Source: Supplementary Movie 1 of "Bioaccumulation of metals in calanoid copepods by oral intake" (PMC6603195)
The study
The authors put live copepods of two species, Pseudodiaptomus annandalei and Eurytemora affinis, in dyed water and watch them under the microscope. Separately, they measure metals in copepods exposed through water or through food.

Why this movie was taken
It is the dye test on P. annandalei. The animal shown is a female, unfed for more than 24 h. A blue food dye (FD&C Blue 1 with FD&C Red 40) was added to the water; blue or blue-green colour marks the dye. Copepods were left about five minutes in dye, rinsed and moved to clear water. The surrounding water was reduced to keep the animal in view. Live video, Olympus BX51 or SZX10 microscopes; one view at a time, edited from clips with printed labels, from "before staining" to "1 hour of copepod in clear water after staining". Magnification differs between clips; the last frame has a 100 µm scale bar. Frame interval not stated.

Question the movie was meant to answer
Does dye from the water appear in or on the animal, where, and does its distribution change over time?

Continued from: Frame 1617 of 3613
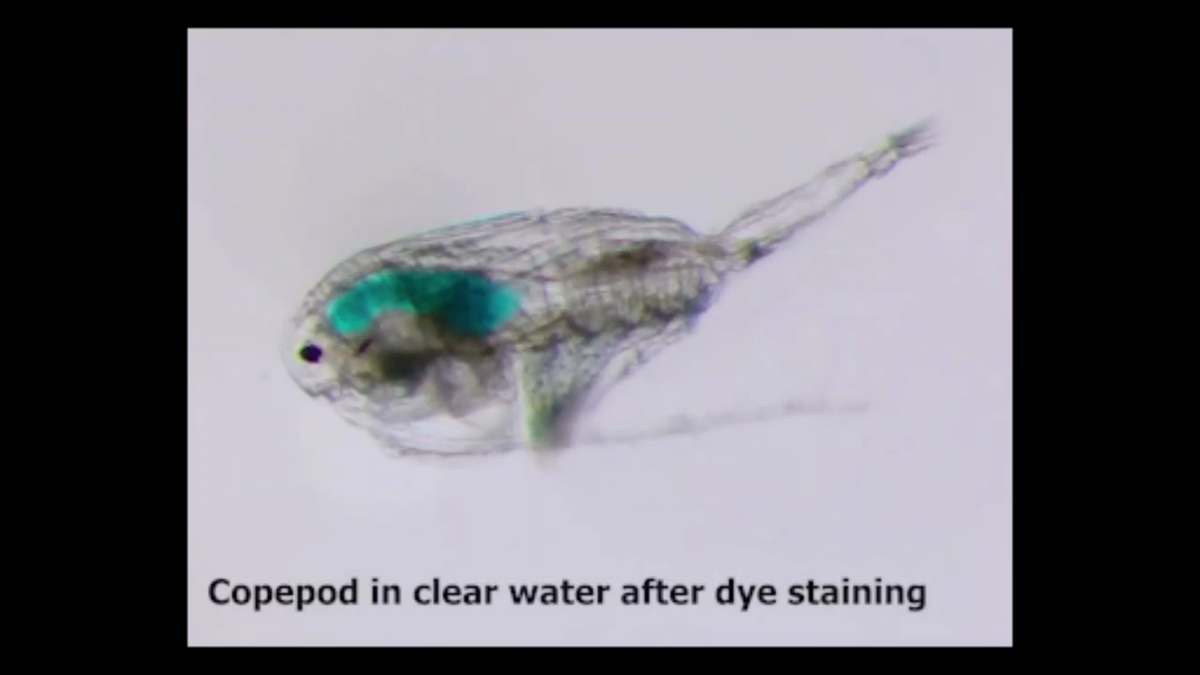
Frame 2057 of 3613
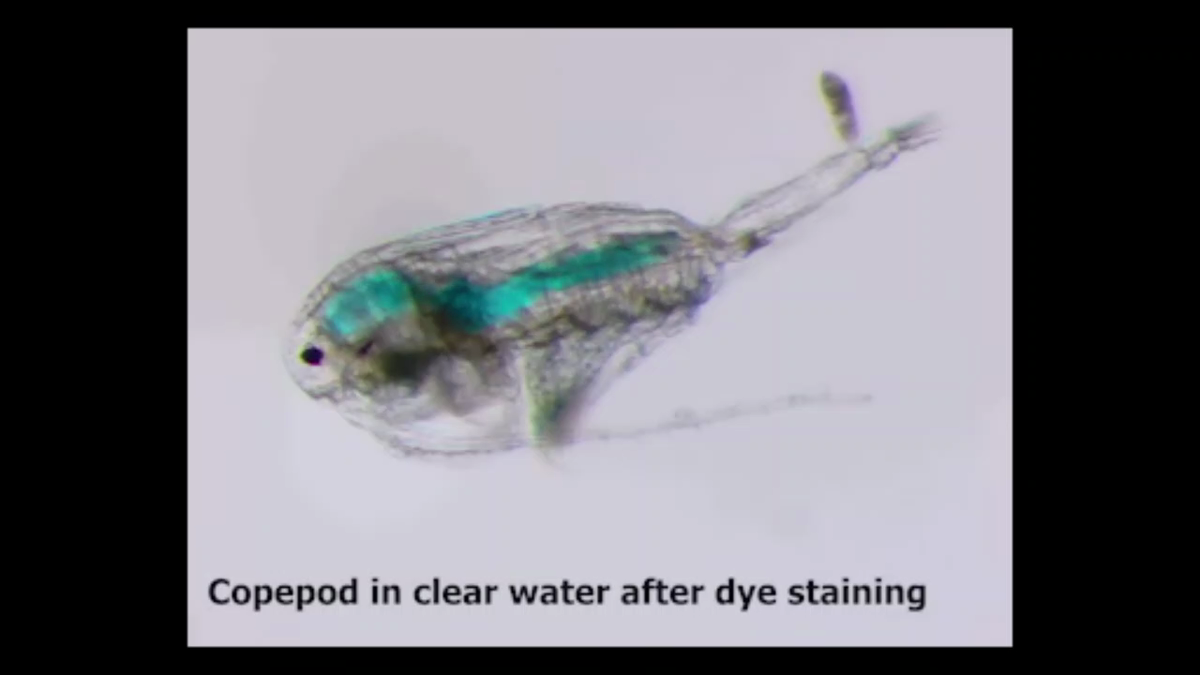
The female's gut now switches from kneading to emptying. The brown rod slides back through the rear trunk, squeezes through the narrow waist into the tail, travels along the hindgut and emerges as a compact pellet on the tail's back-facing side, near the tip, where calanoids have their anus. This settles the rod as gut residue rather than ovary, and shows that over 24 h of starvation had not fully emptied her.

The dyed fluid follows before the pellet is out. Once the rod has cleared the waist, the dye's rear end tapers and then runs back through the former undyed gap, covering roughly two thirds of its advance while the pellet is still inside the tail. The rest, almost to the waist, follows as the pellet is expelled and afterwards. Clearing of the rear midgut, rather than opening of the anus, therefore seems to make way for the fluid. The gap was probably contracted midgut, not its end. As the dye lengthens, the mid-trunk section thins, so this is redistribution of swallowed fluid, and pulsing of the dyed sections at the same time fits peristalsis.

Some brown material lags behind and borders the dye's rear end. The tail remains undyed after the pellet leaves, so dye has advanced from front to back but not visibly left her, further favouring intake by mouth.

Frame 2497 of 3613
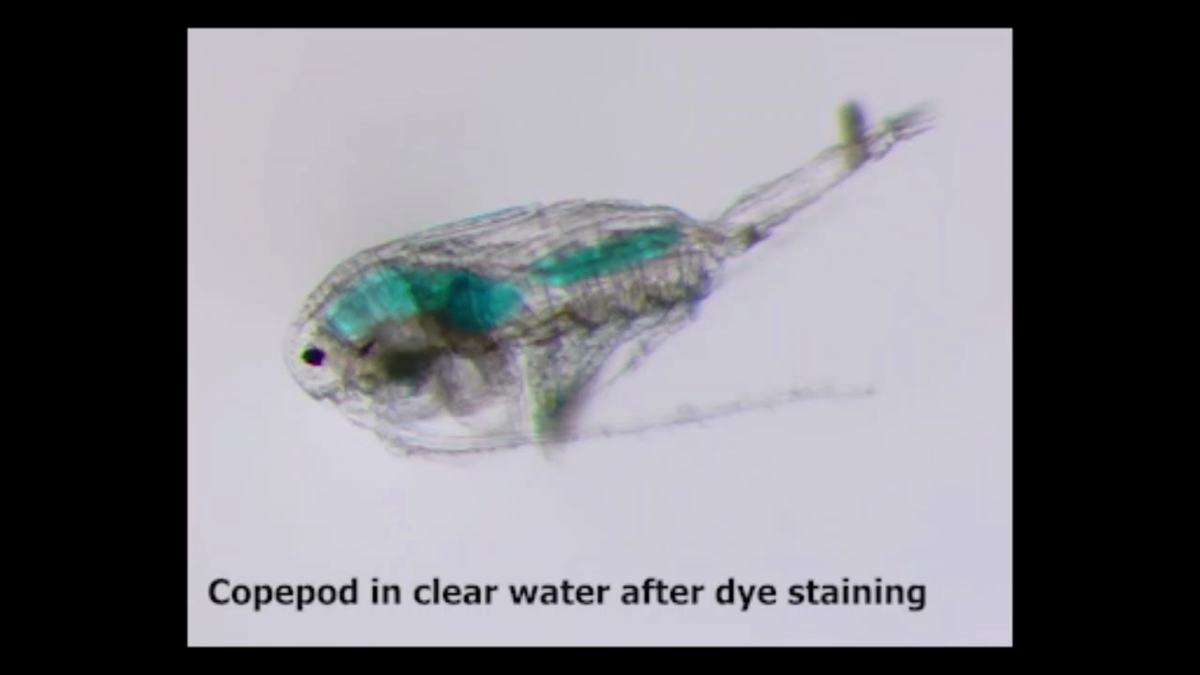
The female's midgut has split its swallowed fluid into two pools, probably by contracting its wall at mid-trunk. The dye that ran almost unbroken toward the waist is now interrupted: the front pool fills out into a broad, blunt lobe, while the rear pool stays as a slender slug. With her eye and trunk almost fixed, and only a rear limb briefly swinging out from the belly, tilt is unlikely. The front pool's rear lobe blunts and tapers again and again, and the gap widens and narrows with it, so the squeeze pulses, probably pushing some fluid forward while the rear pool is retained. Since she is in clear water, the fuller front lobe most likely reflects redistributed dye, not new intake.

The rear pool still stops just ahead of the waist, and the tail remains colourless, so emptying has paused after the pellet. The dark border at the pool's rear has become less distinct, perhaps because residue there mixed or shifted. The pellet remains beside the anus, its base now overlapping the tail; it probably tilted out of focus rather than re-entered.

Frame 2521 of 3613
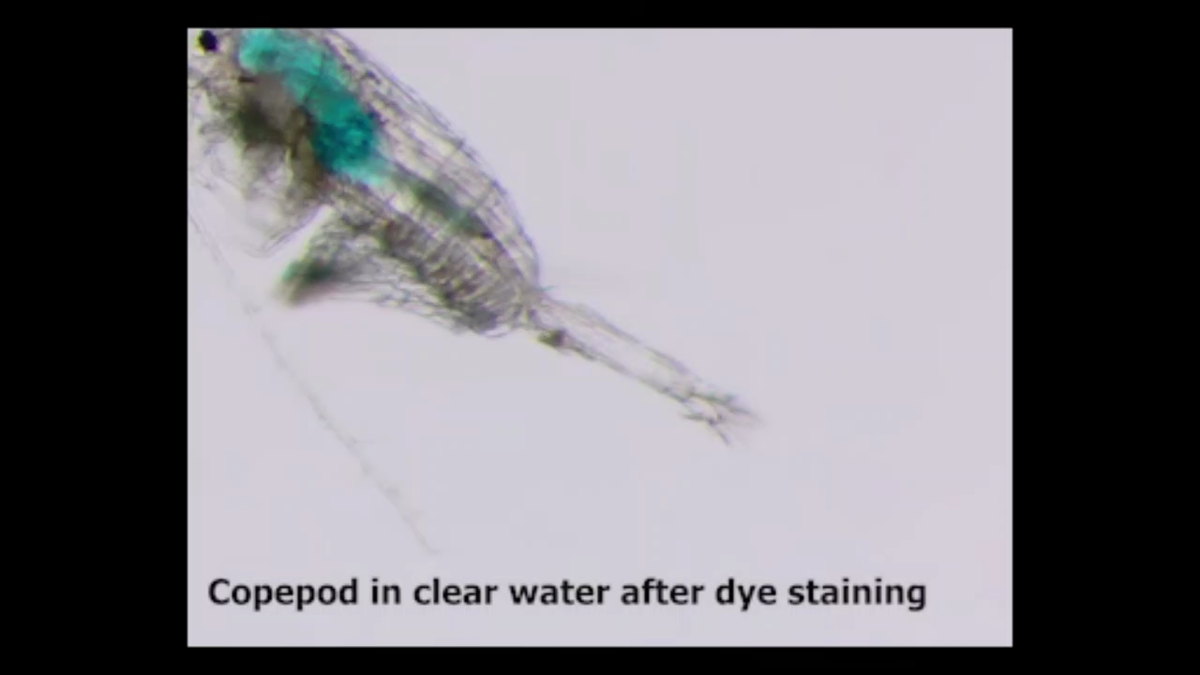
The female's midgut first keeps squeezing: while her body holds still, the front pool's rear lobe tapers and then refills to a blunt end, and the rear pool stays put behind its gap. That is one more small, local cycle.

A jump to another clip, after an unknown time, then shows a different gut state. The front midgut is still strongly dyed, but the rear slug is now a shorter, darker, greenish-brown mass with only a trace of blue-green. Probably the rear fluid was moved forward or voided while residue gathered there, perhaps as the start of another pellet; neither transfer is seen. If the edit is out of time order, this could instead be the original brown rod before defecation, so dye loss from the rear gut is unproven.

The pellet is no longer beside the anus, which fits detachment if the clip is later. Her tail remains colourless and her limb tuft greenish, so dye is still confined to the gut and these appendages.

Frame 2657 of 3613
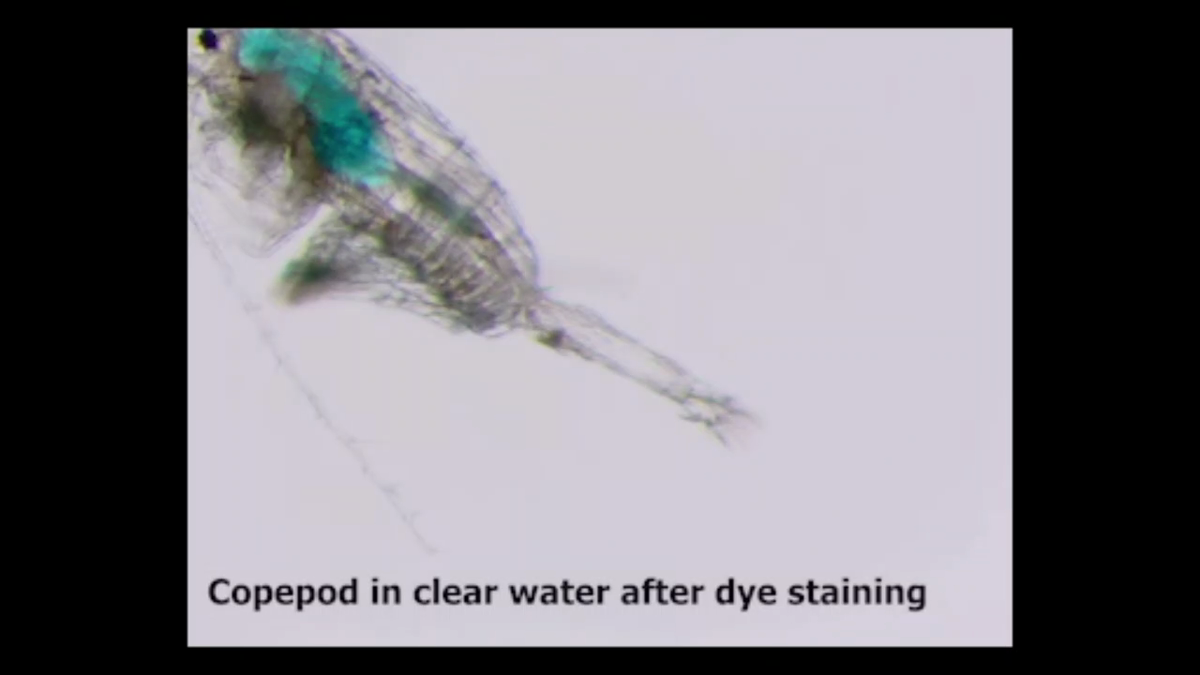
The female's midgut keeps its dye in the front section, with only slight wall movement. Her eye, trunk and tail stay almost fixed while the pale rear margin of the dyed lobe slims and broadens a little, without gaining lasting ground backward. This fits weak continued squeezing by gut muscle, but the changes are too small to count as clear cycles. The pale margin probably marks a thin layer of fluid where the lumen narrows, and the darker, mottled core just ahead of it a thicker pool, perhaps seen through folds of gut lining.

The greenish-brown mass behind it neither moves nor becomes more compact, and its blue-green trace persists. My suggestion that it is the start of another pellet therefore gains no support here, and its place in the sequence remains unresolved. Tissue along her back and her tail stay colourless, and the limb tuft keeps its tint, so there is no visible leakage or clearance over this stretch.

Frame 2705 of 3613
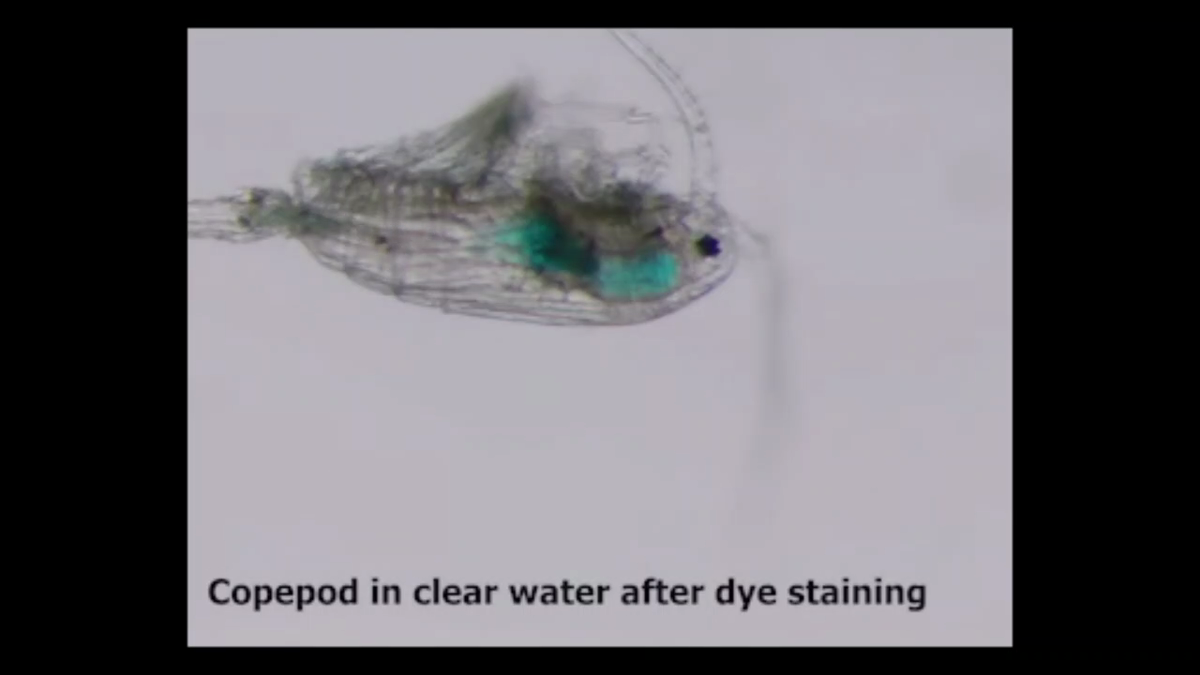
The female's gut has probably carried its rear contents on toward the hindgut. After a cut and an unknown delay, the greenish-brown mass is gone from the rear trunk, and similar, looser material now lies at the waist and reaches into the tail base. Its front edge seems to draw back slightly toward the tail while her trunk barely shifts, although low contrast makes this tentative. If the clips are in time order, this revives the idea that the mass was residue on its way to defecation. Its faint blue-green cast would make it the first hint of dyed material at the hindgut entrance, but pigment or overlapping tissue could give the same tint, and no new pellet is seen.

The front midgut still holds most of the dye, as a paler pool behind the eye and a darker one behind it, tapering backward. That taper fits a contracted gut wall, yet it hardly changes here, so active squeezing is not evident. Tissue along her back stays colourless, showing no leakage.

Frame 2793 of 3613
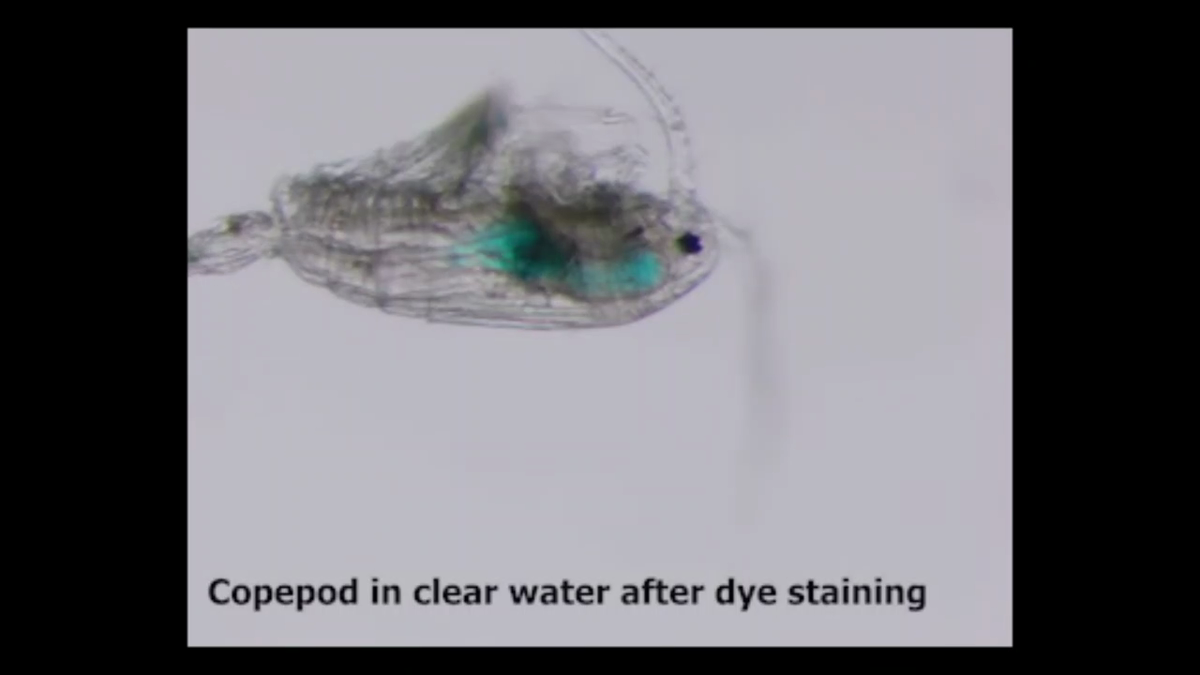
The female's hindgut is carrying the greenish-brown residue away. The loose material leaves the rear trunk, passes through the waist and fills the tail base, then thins from its front end backward until that tail segment is nearly clear. Her trunk barely moves, so this is transport inside the gut, probably by a contraction wave running toward the anus. It confirms the backward movement I called tentative, and makes pigment or overlapping tissue an unlikely explanation. The tail's end lies out of view, so expulsion is probable but unseen. The residue's faint greenish cast hints at some dye leaving with it, without proving it.

Her tail also bends toward her back, perhaps as part of defecation.

The front midgut keeps most of its dye but shifts it: the pool behind the eye pales in its rear half, while the tapered rear end fills in more strongly without clearly advancing. That suggests renewed squeezing and mixing, although slight tilt or focus could contribute.

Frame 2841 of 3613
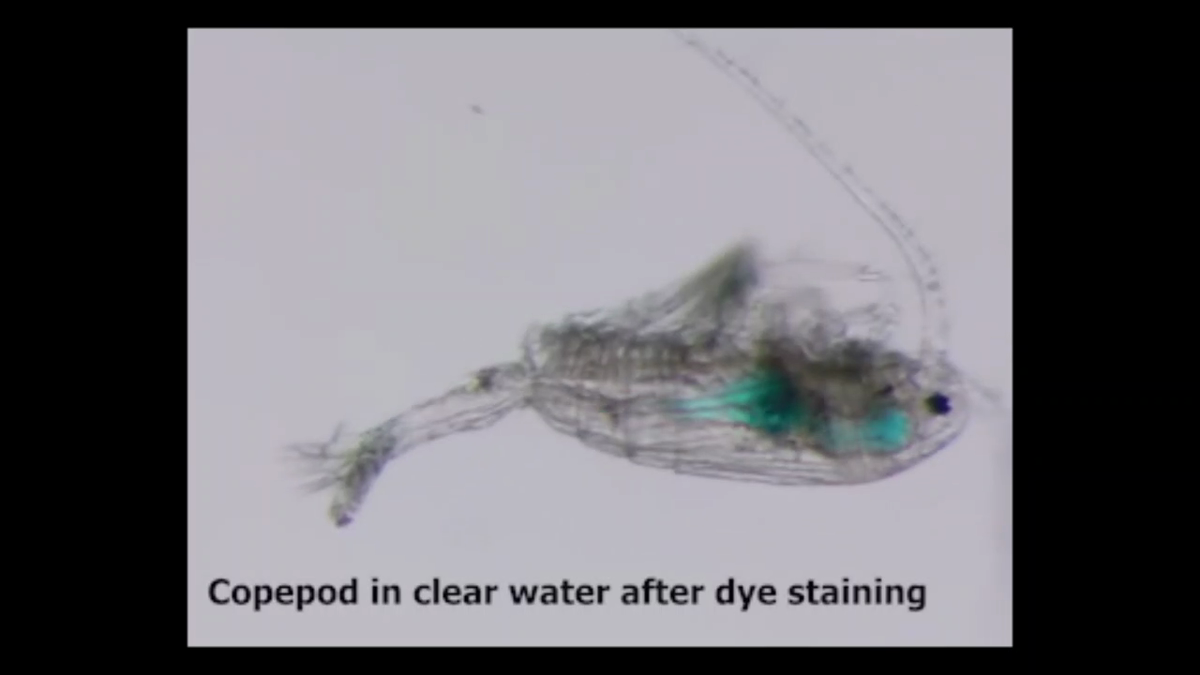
The female now defecates, which settles the expulsion that was out of view before. As her tail comes into view, greenish-brown residue fills its far segments, and only a small dark tip shows beside the tail fork. While her trunk and tail stay nearly fixed, that tip pushes out on her back-facing side, where the anus lies, until a stubby pellet protrudes. Hindgut muscle is probably squeezing it out. The pellet is dull greenish with no distinct blue, so any dye it carries is slight or masked by brown residue.

A small dark spot on the belly side of the tail base never moves, so it is probably part of her genital segment rather than residue.

Her front midgut extends its dyed point backward as pellet release proceeds, gaining roughly a tenth of trunk length. The point is split into fine streaks, which suggests fluid threading between folds of a narrowed gut. As with the earlier pellet, dye starts back before the residue has fully left her, so clearing of the rear midgut may open space for it, but most dye stays forward.

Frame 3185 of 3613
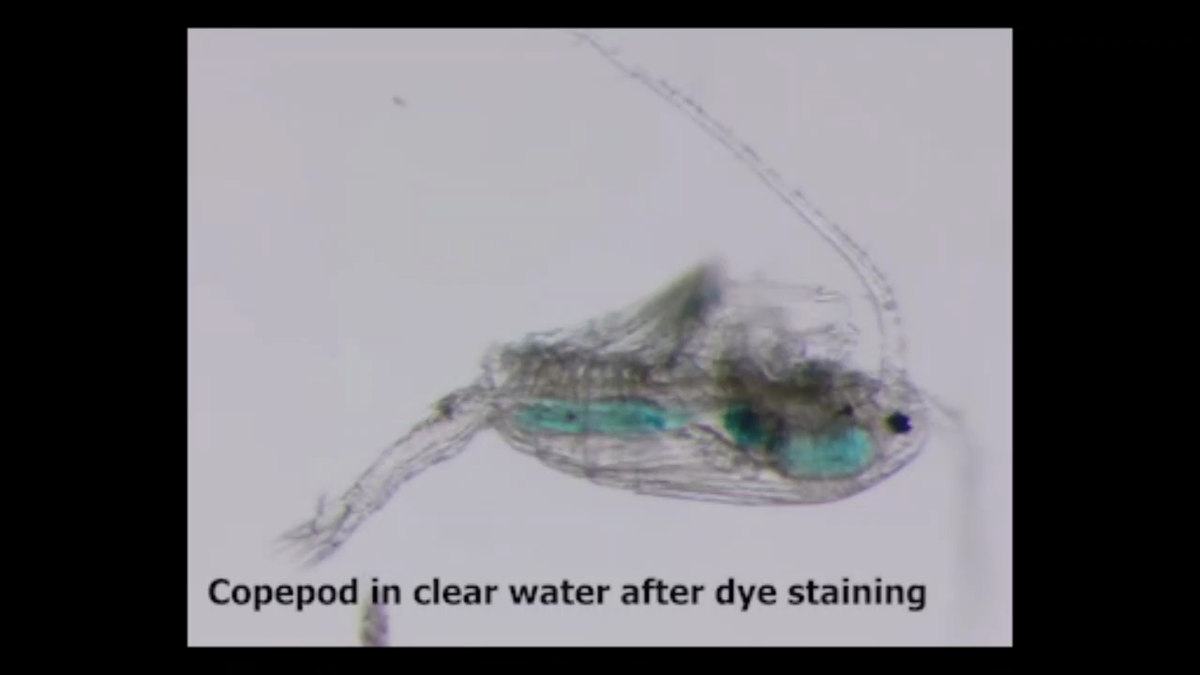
The female finishes defecating, and her midgut refills from the front. The pellet lengthens out of the anus and drops free as a compact rod, still with no distinct blue. While it is coming out, dye reaches backward as thin streaks; as it detaches they lengthen in pulses, at times drawing back again, and only when it lies clear of the tail does dye fill the rear trunk almost to the waist. With the first pellet, much of the advance came earlier, while the pellet was still inside the tail. What the two events share is that dye moves back after residue has left the rear midgut, so the moment of expulsion itself is unlikely to be the trigger. Backward peristalsis, relaxation of the rear gut wall, or both could drive it.

The mid-trunk gut then narrows, and the continuous dye column separates into a broad rear pool and a shrunken dark front pool, joined by a faint taper. Meanwhile the pool behind the eye, briefly paler and smaller, fills out again. A contraction probably pushes fluid both ways, since she is in clear water and the dye total need not rise.

Her tail is again colourless, so the bulk of the dye stays in the midgut, with no visible leakage into surrounding tissue.

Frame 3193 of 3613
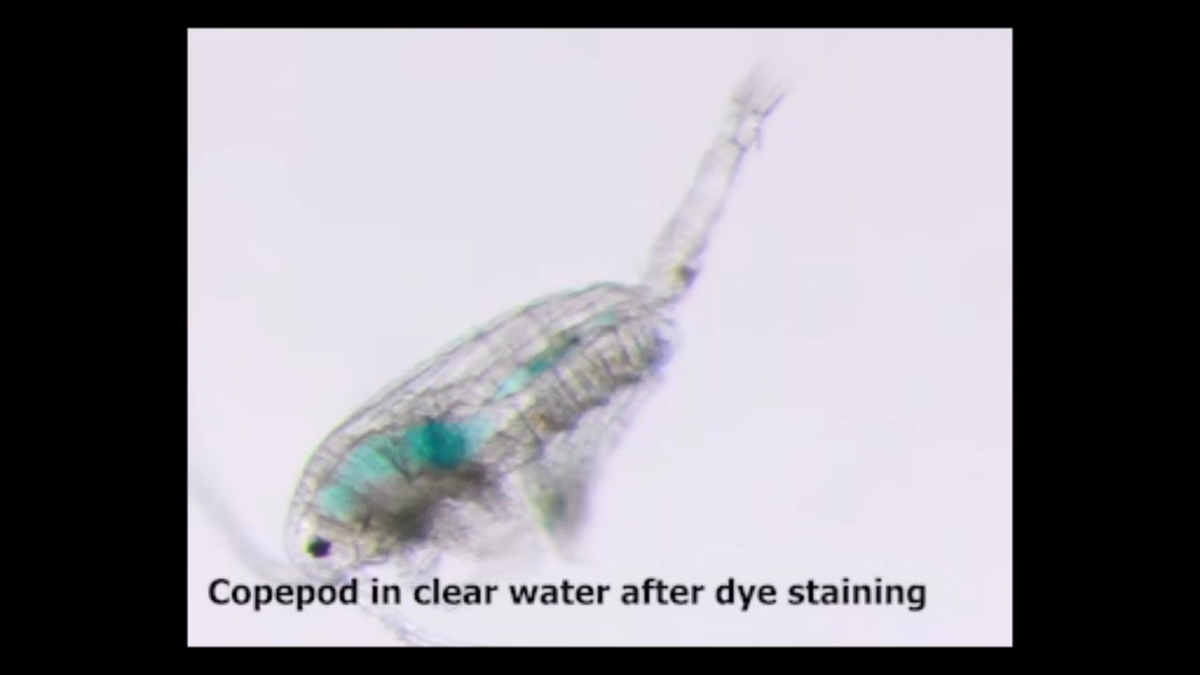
The female's midgut still holds the swallowed dye in separate pools, but after a cut and an unknown delay she has less fluid in the rear. The broad rear pool is now a slender slug ending in a faint thread near the waist, while the dark pool at the back of the front midgut is rounder and fuller, with a pale fringe reaching backward. If the clips are in time order, the rear gut wall has probably contracted and pushed some fluid forward. The transfer is unseen, though, and loss through the anus, her changed orientation or the brighter lighting could also contribute.

Darker greenish material within the slug may be residue gathering or overlapping gut folds; no new pellet is evident. Her tail stays colourless apart from the dark spot, still on the belly side of its base in this new view, which supports the genital-segment reading. Her limb tuft keeps its tint, and no dye has visibly spread into surrounding tissue.

